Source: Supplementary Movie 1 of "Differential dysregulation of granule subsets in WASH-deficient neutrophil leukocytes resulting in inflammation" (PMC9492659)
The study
The authors ask how the actin nucleation-promoting protein WASH affects trafficking and secretion of different granule types in neutrophils, comparing wild-type mice with mice lacking WASH in blood-forming cells.

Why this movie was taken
It is the wild-type recording of a pair; the other movie shows a WASH-deficient cell. Neutrophils isolated from mouse bone marrow were transfected by nucleofection with EGFP-LAMP3 (green; LAMP3, also called CD63, is a membrane protein of azurophilic granules) and imaged live 3-4 h later. No stimulus is stated for this movie. Imaging is by TIRF microscopy, which lights only a thin layer (about 100 nm) next to the coverslip, so the signal comes from the part of the cell at or close to the attached plasma membrane. Single panel, one cell. Recorded for 150 s at about one frame per second; the printed clock runs from 00:00 to 02:28 (labelled "sec", but read as min:sec). Playback 10 fps. Scale bar 5 µm.

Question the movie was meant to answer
How do LAMP3-labelled granules near the plasma membrane behave over time in a wild-type neutrophil, and how much does each one move?

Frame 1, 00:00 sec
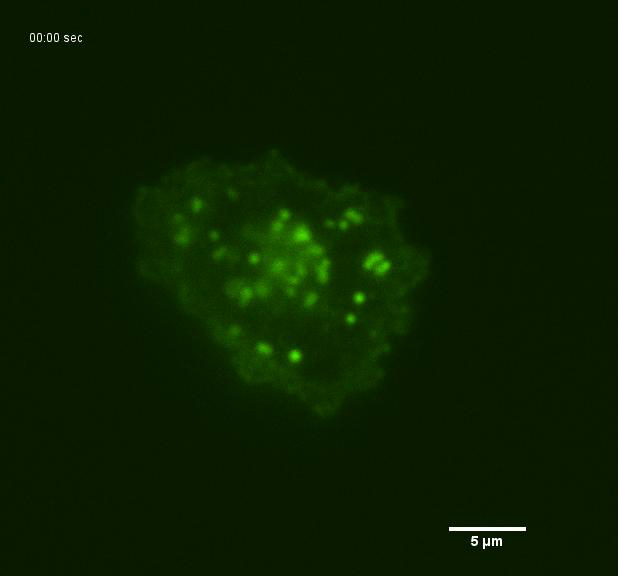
This neutrophil has spread against the glass and holds its LAMP3-bearing organelles in reserve near the attached membrane. Azurophilic granules carry myeloperoxidase and serine proteases, which neutrophils mostly deliver to phagosomes and release outside only sparingly, since they damage tissue. In general, such organelles travel on microtubules, are caught or pushed by cortical actin, and are tethered and docked before fusion. WASH activates Arp2/3 to build branched actin on endosomal membranes, so the study asks whether that actin governs granule movement and release; this wild-type cell sets the baseline.

The cell is flattened to nearly 20 µm across with a ruffled, irregular margin, so it is adherent, though one frame cannot show whether it is migrating. Roughly thirty EGFP-LAMP3 puncta lie within TIRF reach. Many crowd the centre over a diffuse haze, probably deeper granules or a perinuclear pool, while others sit singly or in small clusters toward the periphery. The sharp, bright ones are probably closest to the membrane. Faint label out to the cell edge suggests some LAMP3 is in the plasma membrane. Because the protein was made only hours ago, some puncta may be late endosomes or lysosomes rather than classical azurophilic granules. Their mobility is still unknown.

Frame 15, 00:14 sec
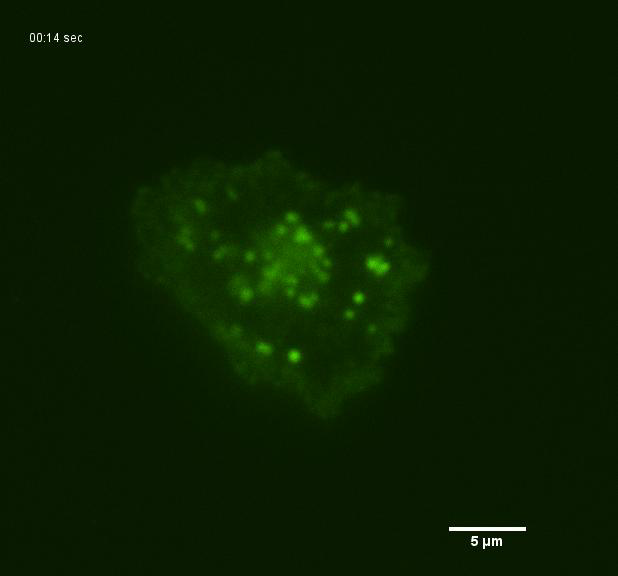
The neutrophil is holding most of its peripheral LAMP3 organelles nearly in place. The bright granule near the lower margin and its dimmer neighbour barely shift in 14 s, whereas microtubule motors, typically running near 1 µm/s, could have carried them across much of the cell. Tethering to the membrane or caging in cortical actin probably restrains them, though the frames cannot tell these apart.

Restraint is not complete. One granule of a peripheral pair wanders about half a micrometre toward its partner, then drifts partly away again, as expected of confined motion on a loose tether. The bright peripheral cluster changes shape without dispersing, and puncta around the central pool rearrange over short distances. A faint punctum appears beside that cluster after several seconds and persists, probably an organelle moving down into TIRF range. No puncta show a bright, spreading burst suggesting exocytosis at these moments. The cell outline barely changes, so the granule shifts are not simply the cell moving.

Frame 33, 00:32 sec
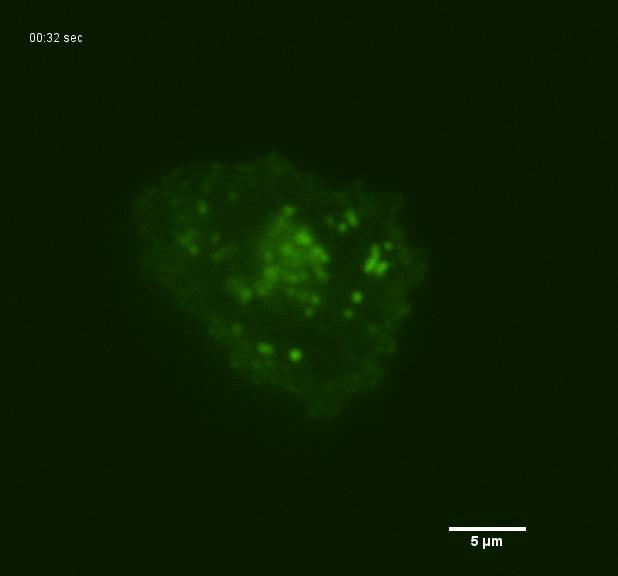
The neutrophil keeps its isolated peripheral LAMP3 organelles restrained while those in groups jostle and separate. The bright granule near the lower margin has moved only about 0.1 µm over 18 s, which strengthens the case for tethering or caging. In the bright peripheral cluster, by contrast, one side extends by roughly half a micrometre after about 23 s, and the compact mass opens into several distinct lobes. It is therefore probably several granules packed together rather than one large organelle. Just below the central pool, a bright body gives way late in the interval to two dimmer puncta about 1 µm apart. Granules separating, or tubulation and fission of an endolysosome, could explain this.

A punctum beside the central pool, on the side away from the cluster, stays bright until 18 s and is gone by 20 s. That is far too abrupt for bleaching, so it probably pulled out of the TIRF layer or was carried off between frames. No spreading halo appears, although full fusion of a granule this bright should have left one; a very fast or partial fusion could be missed. The isolated granules that stay put all dim together by a quarter to a third, which fits bleaching rather than granule loss.

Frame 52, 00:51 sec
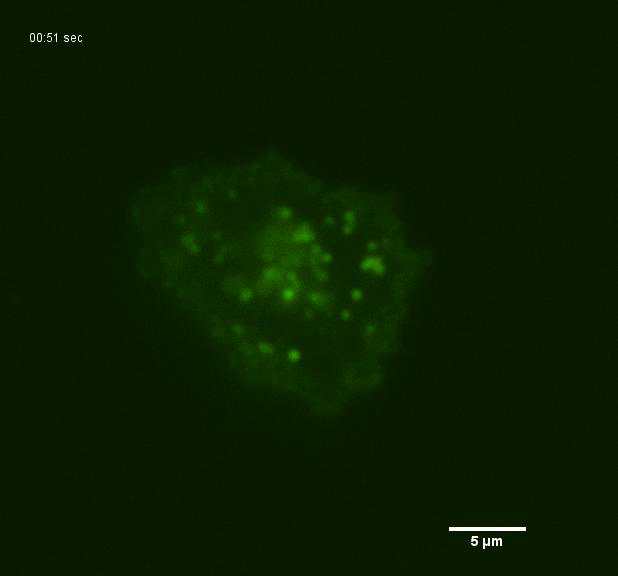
The neutrophil probably brings a LAMP3 organelle from its central pool down to the attached membrane. At the pool's lower edge a punctum is faint at 42 s, more than doubles by 44 s, peaks near 48 s and is still compact, though dimmer, at 51 s. Because TIRF excitation falls off steeply with depth, a descent of only about 100 nm could explain this with almost no sideways movement. At its peak it outshines the steadily bleaching granule near the lower margin, which suits a less-bleached arrival from depth, though clustering of several granules is possible. Fusion is unlikely, since full fusion would spread EGFP-LAMP3 into the membrane, and no halo appears.

The peripheral cluster keeps remodelling: its lobes fold into an arch, and at 48–49 s a small punctum separates from the apex, probably a granule that has come loose. This supports a packed group of organelles. A satellite beside the cluster fades almost in place by 37 s and a faint trace returns there from about 44 s, so it more likely sank than was absorbed. In the upper pair, one granule shifts about 0.4 µm to line up beneath its neighbour. The restless member of the pair below the cluster hops about half a micrometre at 39–40 s and drifts back by 48 s, while the bright granule near the lower margin still moves only about 0.1 µm. Restraint therefore differs between organelles within one cell.

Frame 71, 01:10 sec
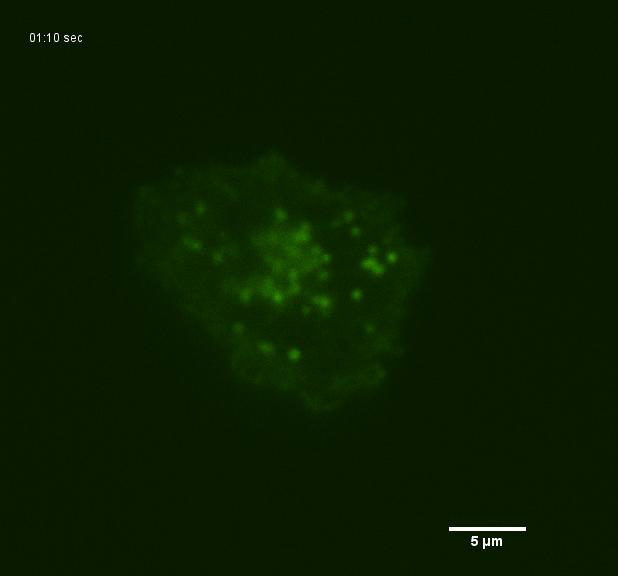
The neutrophil releases one restrained LAMP3 organelle into a short directed run. The restless member of the peripheral pair sits near its site until 55 s, then travels toward the lower edge of the central pool, covering about 1.2 µm by 58 s at up to roughly 0.65 µm/s. It can be followed from frame to frame, so this is one granule, and the speed suits a motor or an actin push better than jiggling on a tether. At 59 s it is gone. The nearest pool punctum does not visibly brighten, so it probably left the TIRF layer; its partner never moves away.

The bright punctum at the pool's lower edge nearly vanishes by 53 s, and a body about 0.3 µm closer to the margin brightens by 55 s and fades by 58 s. Two granules taking turns at the membrane, or one dipping and returning, would look alike.

The peripheral cluster unfolds from an arch into a slanted row. About 1.2 µm beyond it, a hazy patch at 67 s sharpens into a compact punctum at 68 s and brightens in place to 70 s, as expected of an organelle descending from deeper cytoplasm; nothing is seen crossing from the cluster. At the pool's lower outer corner another body begins to brighten at 69–70 s. In the upper pair, the lower granule shifts about 0.8 µm outward, and a faint third body on the inner side stretches toward the pair. The granule near the lower margin stays put, and no spreading flash suggests fusion.

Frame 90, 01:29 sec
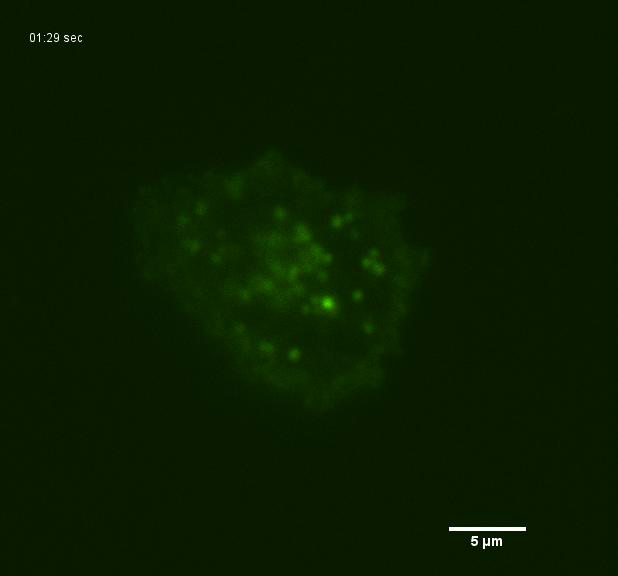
The neutrophil probably brings LAMP3 organelles closer to its attached membrane at one spot in two steps, while another organelle makes only a brief visit. Beside the central pool's lower outer corner, the new body levels off from 72 to 77 s, then climbs again to a peak near 85 s and is still the brightest punctum at 89 s, shifting only about 0.2 µm. At its peak it is as bright as the granule near the lower margin was at the start, although that granule has since lost nearly two thirds of its signal to bleaching. The added label therefore probably comes from beyond the illuminated layer. A descent into the steep TIRF field explains this well, perhaps with two granules arriving in turn; stacking of bleached neighbours would need several of them. Both tails of LAMP3 face the cytosol, so a change in granule pH is an unlikely cause.

The punctum outside the peripheral cluster dims almost in place from 72 s and is gone by 74 s. It most likely withdrew from the membrane without lasting capture; a brief fusion is possible, but no spreading halo shows. On the inner side of the upper pair, the faint third body brightens about threefold in place between 71 and 74 s, while the pair's lower member fades, so these granules probably change depth more than they travel. The central haze dims too, probably through bleaching and some pool retreat. The granule near the lower margin remains restrained.

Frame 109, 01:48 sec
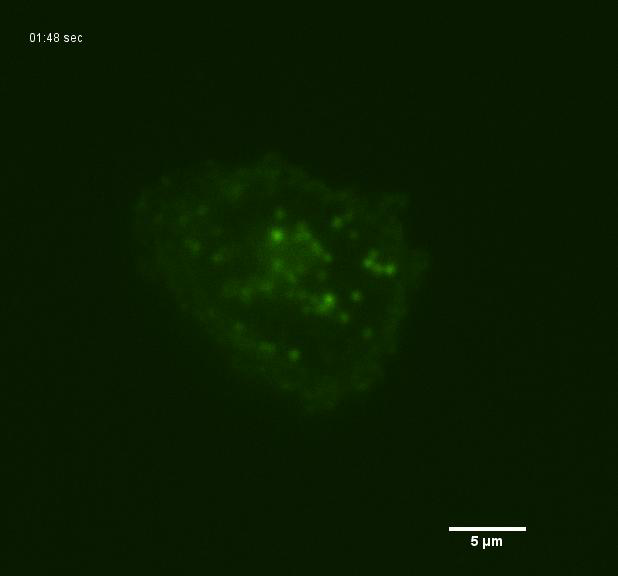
The neutrophil probably brings a LAMP3 organelle abruptly to its attached membrane at the upper inner side of the central pool. Nothing stands out there at 103 s, but a compact body is present at 104 s, roughly doubles by 106 s and then flickers by about a third from one second to the next. This is faster than the gradual brightening seen earlier, which suits transport or a push from below, and the flicker suits bobbing in depth; several granules gathering is possible. It stays compact, giving no sign of fusion.

The earlier bright body at the pool's lower outer corner loses nearly half its signal between 90 and 106 s, faster than held granules bleach, and broadens into lobes. It is probably withdrawing or coming apart, and by 108 s a sharp component stands about 0.3 µm to its outer side. Just over 1 µm away a separate punctum brightens in place from 92 s and persists, with nothing seen leaving the body. It settles within about 0.2 µm of the spot from which the granule ran at 55 s, empty in between, so this may be a favoured tethering site.

The peripheral cluster opens into a bent chain as a hazy patch at 94 s sharpens into a body about 0.9 µm beyond its outer lobe. The faded member near the upper pair brightens until about 100 s and fades again, so it probably only bobs in depth. The granule near the lower margin remains fixed.

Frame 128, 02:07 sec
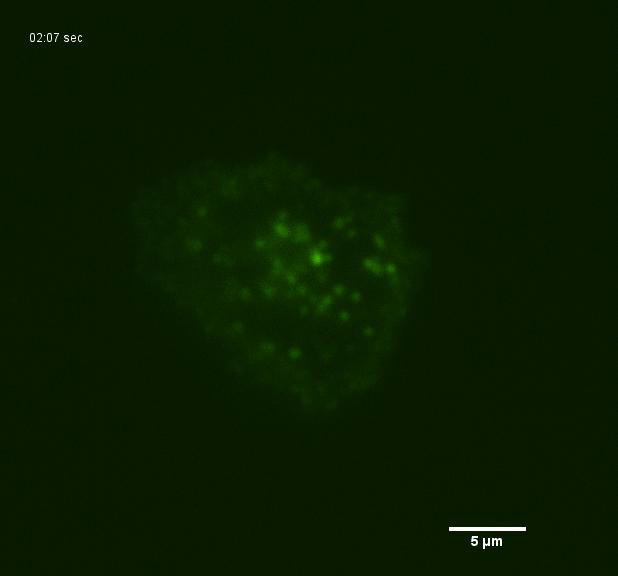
The neutrophil turns over which LAMP3 organelles sit closest to its membrane, without clear evidence that any fuse. The sharp component of the pool's lower outer body edges about 0.4 µm further outward until 112 s and is lost by 114 s, leaving dimmer pieces. At the upper inner side of the pool, the compact body shifts about 0.5 µm, stays bright until 121 s, falls by more than half by 123 s and is only a soft signal at 124–127 s. Both probably withdrew or came apart; a fusion between frames is possible, but no spreading halo shows. On the pool's outer side another body brightens almost in place from 120 s and is the brightest by 126 s. Because both are bright at 121 s, this is not one granule running across. Descent or stacking could explain the newcomer.

At 123 s a punctum appears about 1.7 µm from the peripheral cluster's nearest lobe, and at 124 s a second appears between it and the cluster. The two, 0.9 µm apart, draw together by 126 s and persist as one spot. The first brightens in place and is not seen leaving the cluster, so arrival from deeper cytoplasm is more likely than escape; the second's origin is less certain. The granule near the lower margin remains held.

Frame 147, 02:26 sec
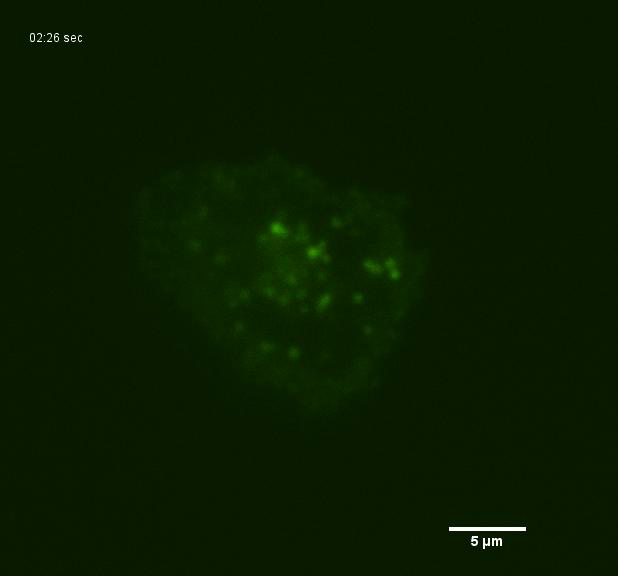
The neutrophil keeps exchanging LAMP3 organelles at its membrane, and some departures prove reversible. The body at the upper inner side of the central pool, which had softened by 124–127 s, nearly doubles between 129 and 130 s in almost the same place and stays bright. This makes fusion there less likely and favours a dip in depth or granules briefly separating.

The punctum outside the peripheral cluster dims almost in place and is lost by 136 s. A faint trace returns there at 137–138 s, moves about half a micrometre inward by 140 s and merges with the cluster's outer lobe at 141 s, so it probably dipped and then rejoined. Below the pool's outer side, one punctum fades by 132 s and another by 135 s, each without travelling, so they probably withdrew rather than joined the neighbouring body, which becomes more compact. The second of these leaves the site where a granule had settled at 92 s, so capture there lasted about 40 s. No spreading flash supports exocytosis. The newcomer on the pool's outer side drifts about half a micrometre and splits into smaller lobes, which suits stacked granules. The granule near the lower margin remains held after nearly two and a half minutes, showing how widely mobility varies within one wild-type cell.

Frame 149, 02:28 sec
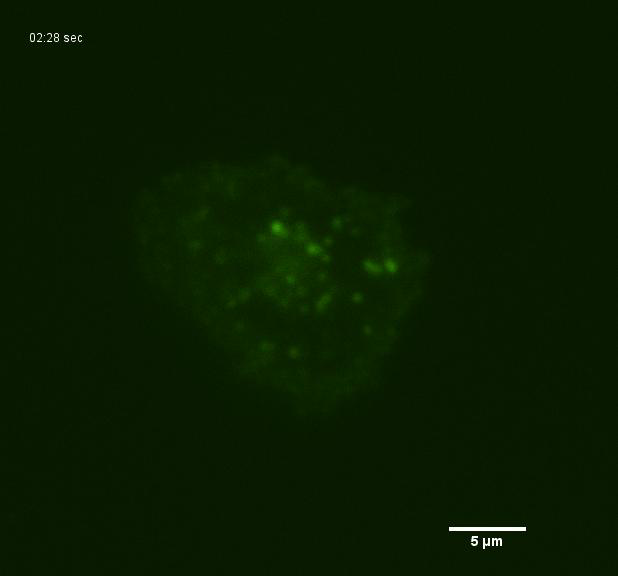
The neutrophil draws two LAMP3 organelles together in its peripheral cluster within about a second. The two stacked bodies on the cluster's outer side are distinct at 146 s but form one elongated spot at 147 s and a compact one at 148 s, as the lower body shifts roughly half a micrometre. A short motor-driven or actin-driven pull could do this. Overlap below the resolution limit is more likely than membrane fusion between them, because this cluster has repeatedly packed and opened.

On the central pool's outer side, the bright body dims while a small lobe edges outward and stands apart, further supporting a loose group of granules. The granule near the lower margin dims slightly but stays in place. To the end, this wild-type cell combines lasting restraint of some organelles with short, often reversible movements of others, and shows no clear exocytosis. Whether WASH-dependent actin sets that balance requires the WASH-deficient cell.

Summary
The wild-type neutrophil, spread against the glass with a nearly constant outline, keeps LAMP3 organelles in a central pool, peripheral groups and scattered single sites. In general, microtubule motors, cortical actin and tethers set their movement; none is labelled here. The bright granule near the lower margin stays held from 0 to 148 s. The peripheral cluster stays in its territory but opens by 32 s, folds into an arch by 51 s, unfolds by 70 s and draws two bodies together at 147–148 s. One peripheral granule, restless but held until 55 s, runs about 1.2 µm toward the pool by 58 s and then leaves view. Other organelles brighten or fade with little sideways movement: one body peaks beside the pool near 85 s, and another appears at 104 s, softens by 124–127 s and is bright again by 130 s. Depth changes probably explain most of these, with overlapping granules contributing. No spreading halo follows the losses. Full fusion of the brightest granules should have shown one, but fusion of dim granules, or brief or partial fusion, could be missed. Held granules fade to about a fifth of their starting signal, mostly by bleaching.

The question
The movie answers partly. LAMP3 organelles in this cell are mostly restrained, with mobility that differs between individuals. The lower-margin granule ends only about 0.2 µm from its start (0, 32, 89, 127 and 148 s), and its dimmer neighbour stays within about half a micrometre. Clustered organelles shift about 0.5 µm locally (32, 51 and 147–148 s), and one upper granule moves about 0.8 µm (56–60 s). The longest run followed frame by frame is about 1.2 µm in 3 s (55–58 s). Several apparent long moves are instead puncta brightening in place (68, 92 and 123 s). Unstimulated NK cells likewise mix immobile, caged and directed lytic granules (PMC2943471). Crowding and depth changes prevent reliable tracks for every granule. One unstimulated-as-described cell cannot show what is typical, or what WASH contributes.

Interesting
1. The peripheral cluster repeatedly opens and packs without dispersing. A shared actin scaffold or contacts between organelles could hold it. I am fairly sure of the remodelling, not of the cause. Two-colour imaging with F-actin and WASH, plus acute Arp2/3 inhibition, would test this.

2. Newcomers are far brighter than residents. The body that peaks near 85 s matches the lower-margin granule's starting brightness after that granule had lost nearly two thirds of its signal, and the bodies of 106 and 131 s outshine it two- to threefold. Organelles from beyond the illuminated layer probably replenish the membrane zone, and the reversible dip at 121–130 s fits the same traffic in depth. Confidence is moderate, because several bleached granules stacked together could add up. Simultaneous TIRF and widefield imaging would separate depth from overlap, and a pH-sensitive lumenal tag would reveal fusion.

3. A site may be reused. The granule that ran at 55 s left a spot that stayed empty for about 35 s, and another punctum then settled within about 0.2 µm of it and remained from 92 to about 133 s. A lasting tether patch or cortical actin pocket could explain this, but one case may be chance, so confidence is low. Mapping repeat visits in many cells, with and without WASH or Rab27a, would test it.

